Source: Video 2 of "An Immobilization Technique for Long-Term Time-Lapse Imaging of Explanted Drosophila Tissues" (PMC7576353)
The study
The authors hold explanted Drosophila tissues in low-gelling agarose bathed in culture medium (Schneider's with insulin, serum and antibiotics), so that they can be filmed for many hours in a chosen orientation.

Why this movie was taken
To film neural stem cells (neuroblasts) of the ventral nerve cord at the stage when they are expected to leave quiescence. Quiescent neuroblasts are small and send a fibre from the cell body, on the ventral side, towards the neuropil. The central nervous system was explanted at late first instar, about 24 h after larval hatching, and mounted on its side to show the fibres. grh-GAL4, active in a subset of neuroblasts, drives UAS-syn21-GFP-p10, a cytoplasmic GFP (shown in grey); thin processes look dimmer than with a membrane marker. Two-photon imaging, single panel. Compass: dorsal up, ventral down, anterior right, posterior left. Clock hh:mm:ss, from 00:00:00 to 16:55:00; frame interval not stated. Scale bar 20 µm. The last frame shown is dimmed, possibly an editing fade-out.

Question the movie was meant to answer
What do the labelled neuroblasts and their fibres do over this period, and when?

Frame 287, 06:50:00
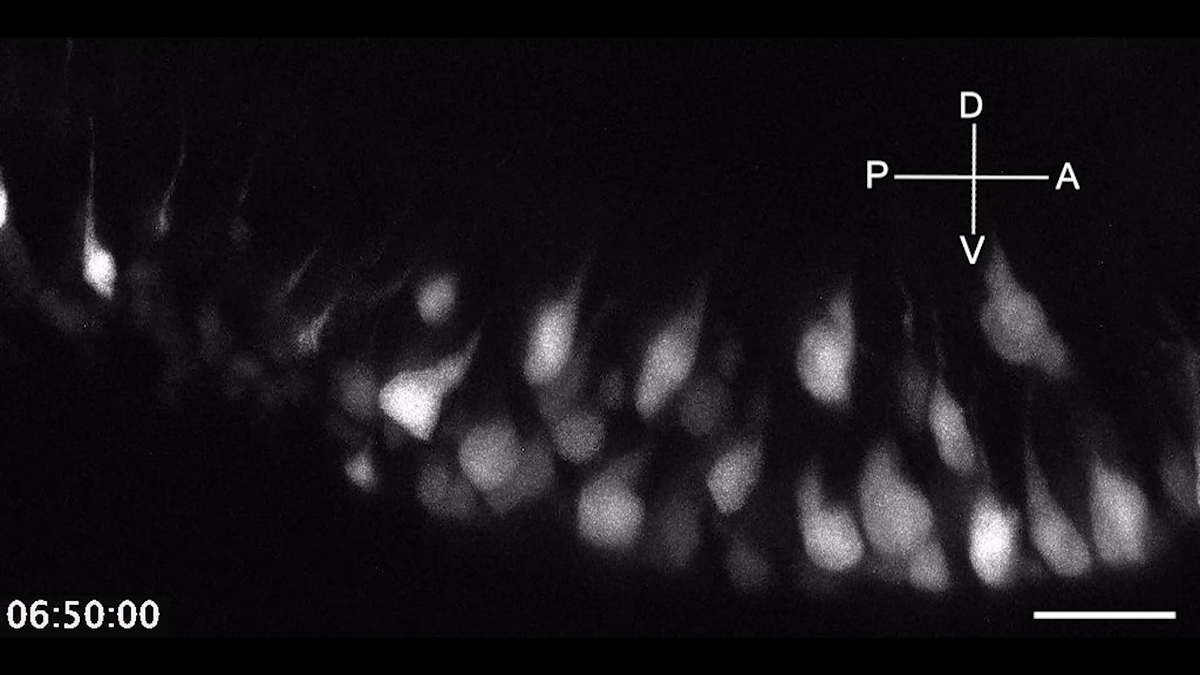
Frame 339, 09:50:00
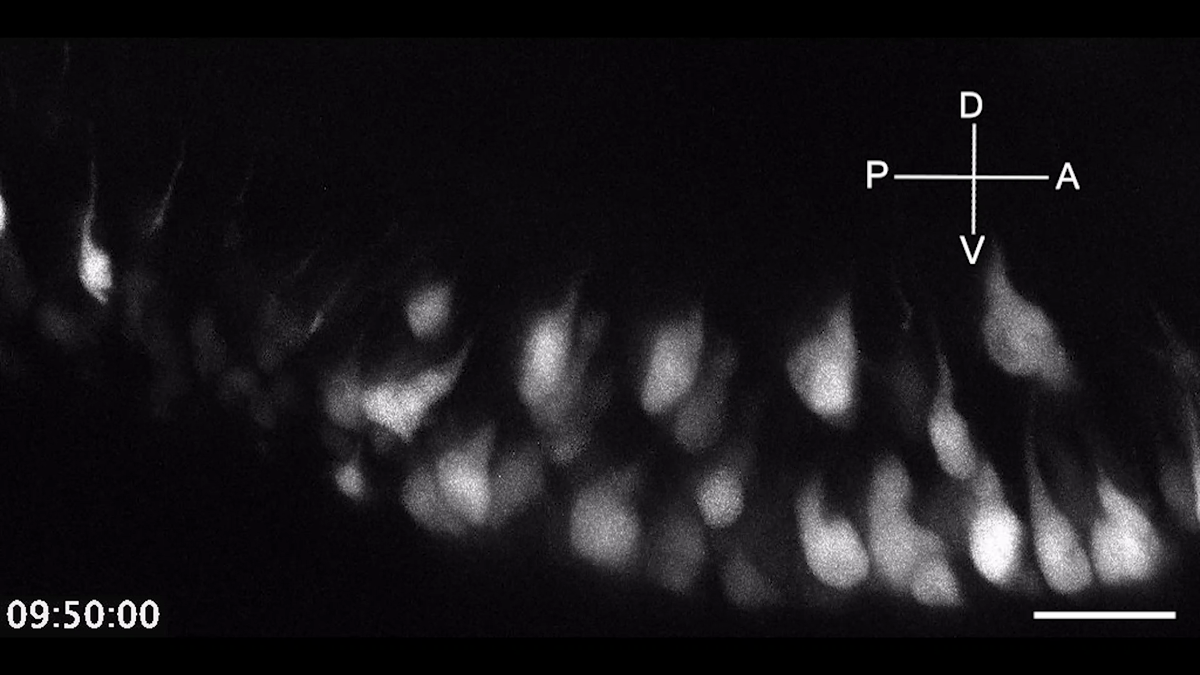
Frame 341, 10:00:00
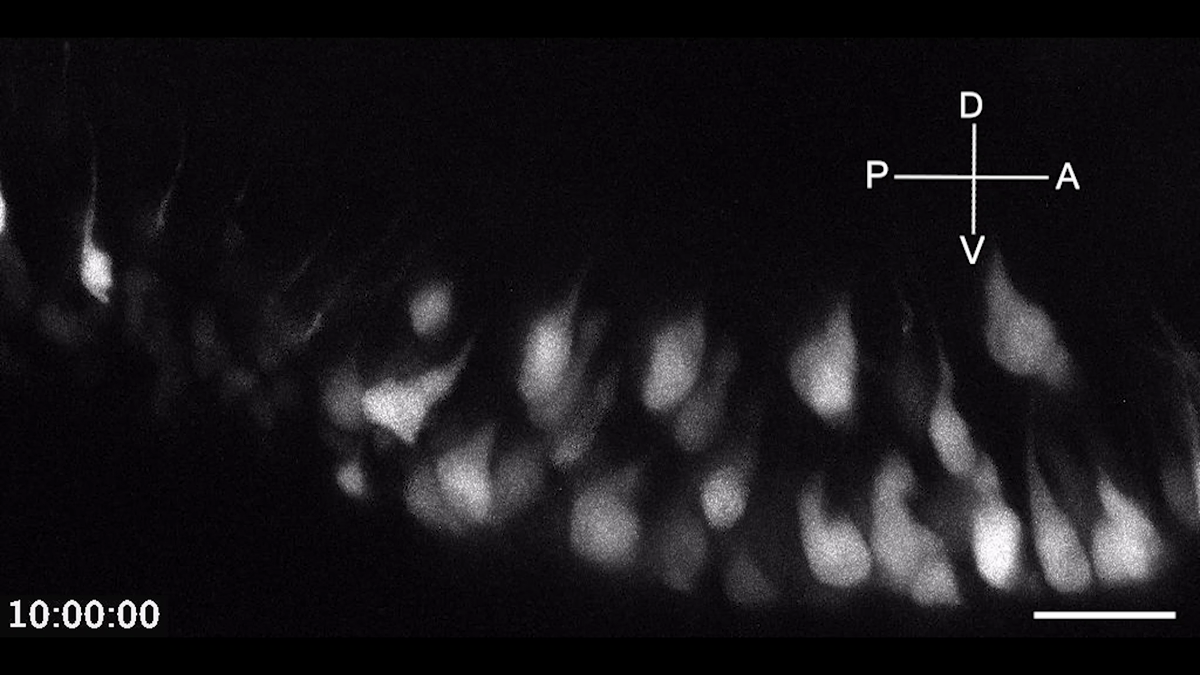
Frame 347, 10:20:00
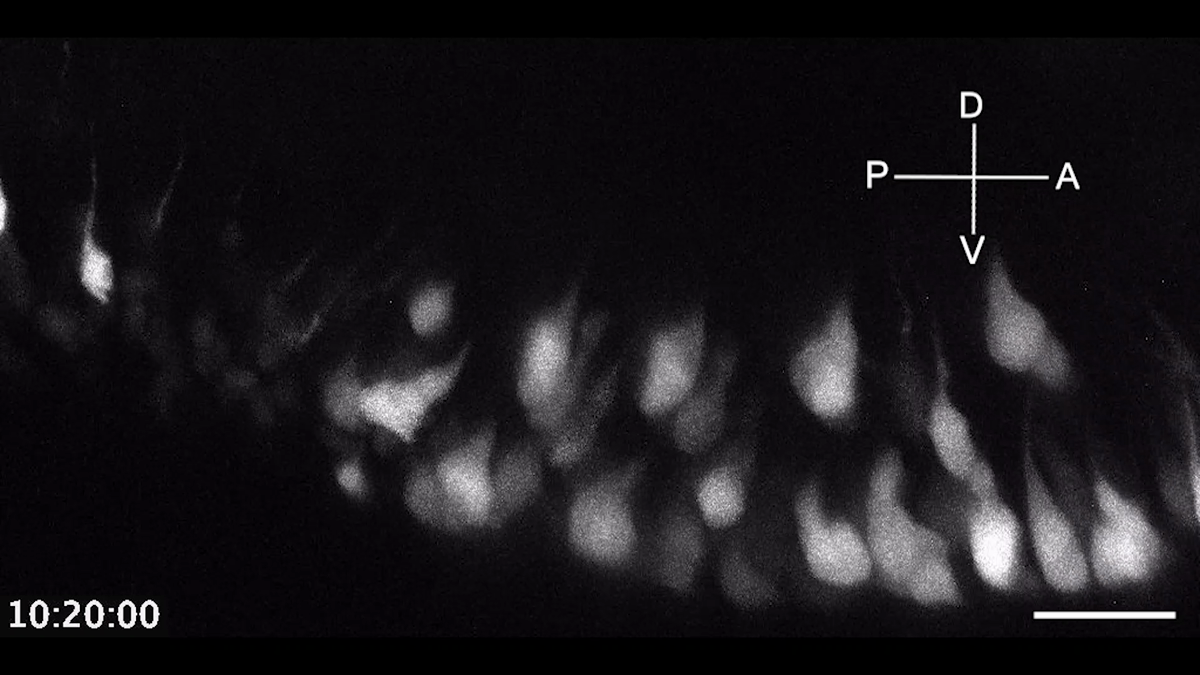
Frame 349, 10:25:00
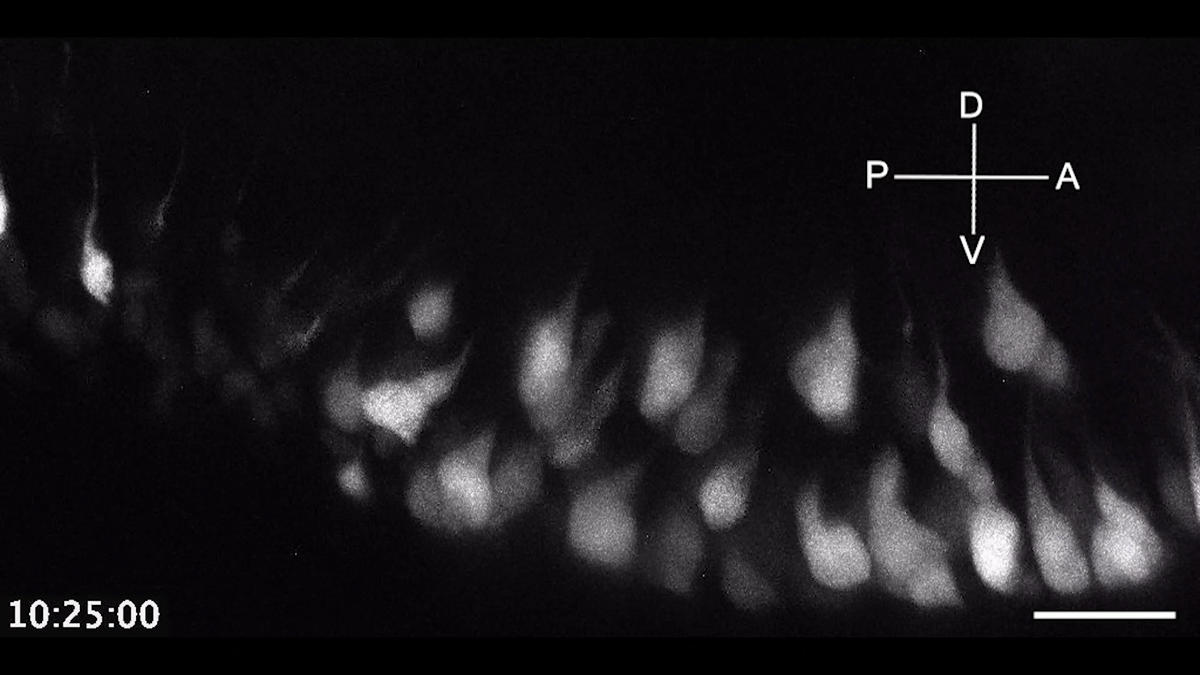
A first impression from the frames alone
One neuroblast may run on a short, regular cycle of about 3.5 h. The notes give a probable division at 03:40, a clear one at 07:00, and a swelling at 10:35-10:50 that narrows at 10:55. At 14:30 (frame 419) a broad rounded mass again fills this site, and by 15:05 (frame 429) the parts look separate. If all four are divisions of this cell, the intervals are about 3 h 20 min, 3 h 55 min and 3 h 35 min, much more even than the 3-10 h spread among other cells. Its GFP also falls from bright to dull over the movie. Dilution by growth and repeated division could contribute, but so could defocus. A cell this regular would argue that culture conditions do not limit the cycle everywhere. Only the 07:00 event is clear; a faint cell behind could cause the 14:30 mass.

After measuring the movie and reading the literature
One reactivated neural stem cell divides repeatedly
In one cultured young fly nerve cord, one neural stem cell clearly divides twice and probably four times in 15 hours, about every 3.3 to 3.9 hours, but whether this is a regular rhythm cannot be tested.

What cannot be tested here comes first: with one cell and three intervals, regularity cannot be judged, and without the z-stack or a chromatin marker the later two events cannot be assigned with certainty.

Larval neuroblasts leaving quiescence enlarge, round up and bud a small daughter dorsally. The movie has 204 different frames at 5 min steps. After registration, a kymograph through the chosen soma shows four dorsal swellings that end abruptly, at 3:40, 7:00, 10:55 and 14:45. The posterior neighbour does not share these steps. In stills the soma rounds each time; a dorsal daughter is plainly cut off in 2 of 4 events, 3:40 and 7:00, while at 10:55 and 14:45 only collapse is seen. Intervals are 3:20, 3:55 and 3:50; the first reader's last interval is corrected.

Several measurements weaken the four-division reading. One shoulder region shows nothing at the last two events and instead rises near 10:00. The gap beside the target brightens with three of the events, so an overlapping cell is possible. A separate swelling at 6:10-6:35, before the 7:00 division, may be early rounding or another cell's mitosis, and the whole-field filter picked that one rather than the final rounding; it also returned 608 candidates, so it is only a locator. I put all four in one cell at about 65%.

At 12 other sites, 5 show two divisions, 4 one clear division and 3 none that I could assign. The five intervals are about 4:50, 4:50, 5:15-5:35, 5:45 and 8:00. One of the single-division cells, the bright neighbour, may have an unclear earlier event near 5:10, which would make 4:15. The target is thus the fastest followed, but no neighbour gave two intervals, so evenness has no comparison. Its mitotic GFP fell from 176 to 129, then stayed flat; two neighbours did not fall, a third fell 13%. Dilution is possible, not shown.

The paper says that neuroblast and GMC divisions continued after reactivation in a few cases (n = 6), and gives ~90 min cycles for third-instar cells only. Figure 2B follows another cell through one division. Serial cycles of cultured later-larval neuroblasts are known. What remains new is a set of interval times from one explant. That neighbouring cells adopt different tempos at reactivation is a suggestion; health, timing or depth differences could explain it.

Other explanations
1. Event 3 or 4 belongs to an overlapping cell (about 25-30%). For: a dim cell lies between target and bright neighbour from about 9:00; the gap ROI rises at the events. Against: the dim cell and the small ventral-anterior cell still appear separate during 14:25-14:40, and the target's wedge shape returns afterwards.
2. The 6:10-6:35 swelling is another mitosis, of a daughter or a hidden cell, rather than early rounding (about 50%). If so, swellings at this site are not all of one cell, which also weakens events 3 and 4. The stalk tip swells at 9:40-10:05 and 13:55-14:15 too; possible daughter divisions, unresolved.
3. Drift, focus, gain or splice (under 5%): neighbours do not step at these times; a shared brightness ripple of about 35 min period is present and smaller than events 1, 2 and 4, but not much smaller than event 3.
4. Chance evenness: not excluded and quite plausible with n=3.
5. Differing health or timing of reactivation across one explant, rather than a set tempo of the cell: untested.

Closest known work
Nearest: PMC7576353 (source, opened): same movie, continued divisions after reactivation stated (n=6). Left as new: only the individual interval times of one cell and the comparison with five neighbours.
PMC3832664 (Homem 2013, opened in passages): isolated larval central-brain neuroblasts followed over many cycles for up to 24 h, cycle length becoming more variable with time. Same: serial cycles in culture. Differs: dissociated cells, not just out of quiescence.
PMC7237217 (CytoCensus, opened in passages): intact wL3 explants, ~90 min cycles, one neuroblast plotted over 14 h, rates steady for 22 h. Differs: late larva.
PMC6486397 (opened in passages): cites that G2-quiescent stem cells make neurons sooner than G0; bears on onset, not on cycle length.
PMC10913722 (review, opened in passages): cites the source for fibre retention.
PMC13226747 and PMC3087489: opened, no match for the words searched. PMC4400586 and PMC9754222: search result only.

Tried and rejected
Frame repeats or splices as source: rejected. Whole-field brightness change: rejected for events 1, 2 and 4 by neighbour ROIs; weaker for event 3. Specificity of the site: the filter was not specific (608 candidates), so it served only to locate candidates. Of 12 other kymograph sites, 5 show two divisions, 4 one clear division and 3 none that I could assign; this shows that the measure detects plain cases. Repeated halving of GFP: not supported (27% fall). Exceptional regularity: not testable. One registration script failed and was redone.

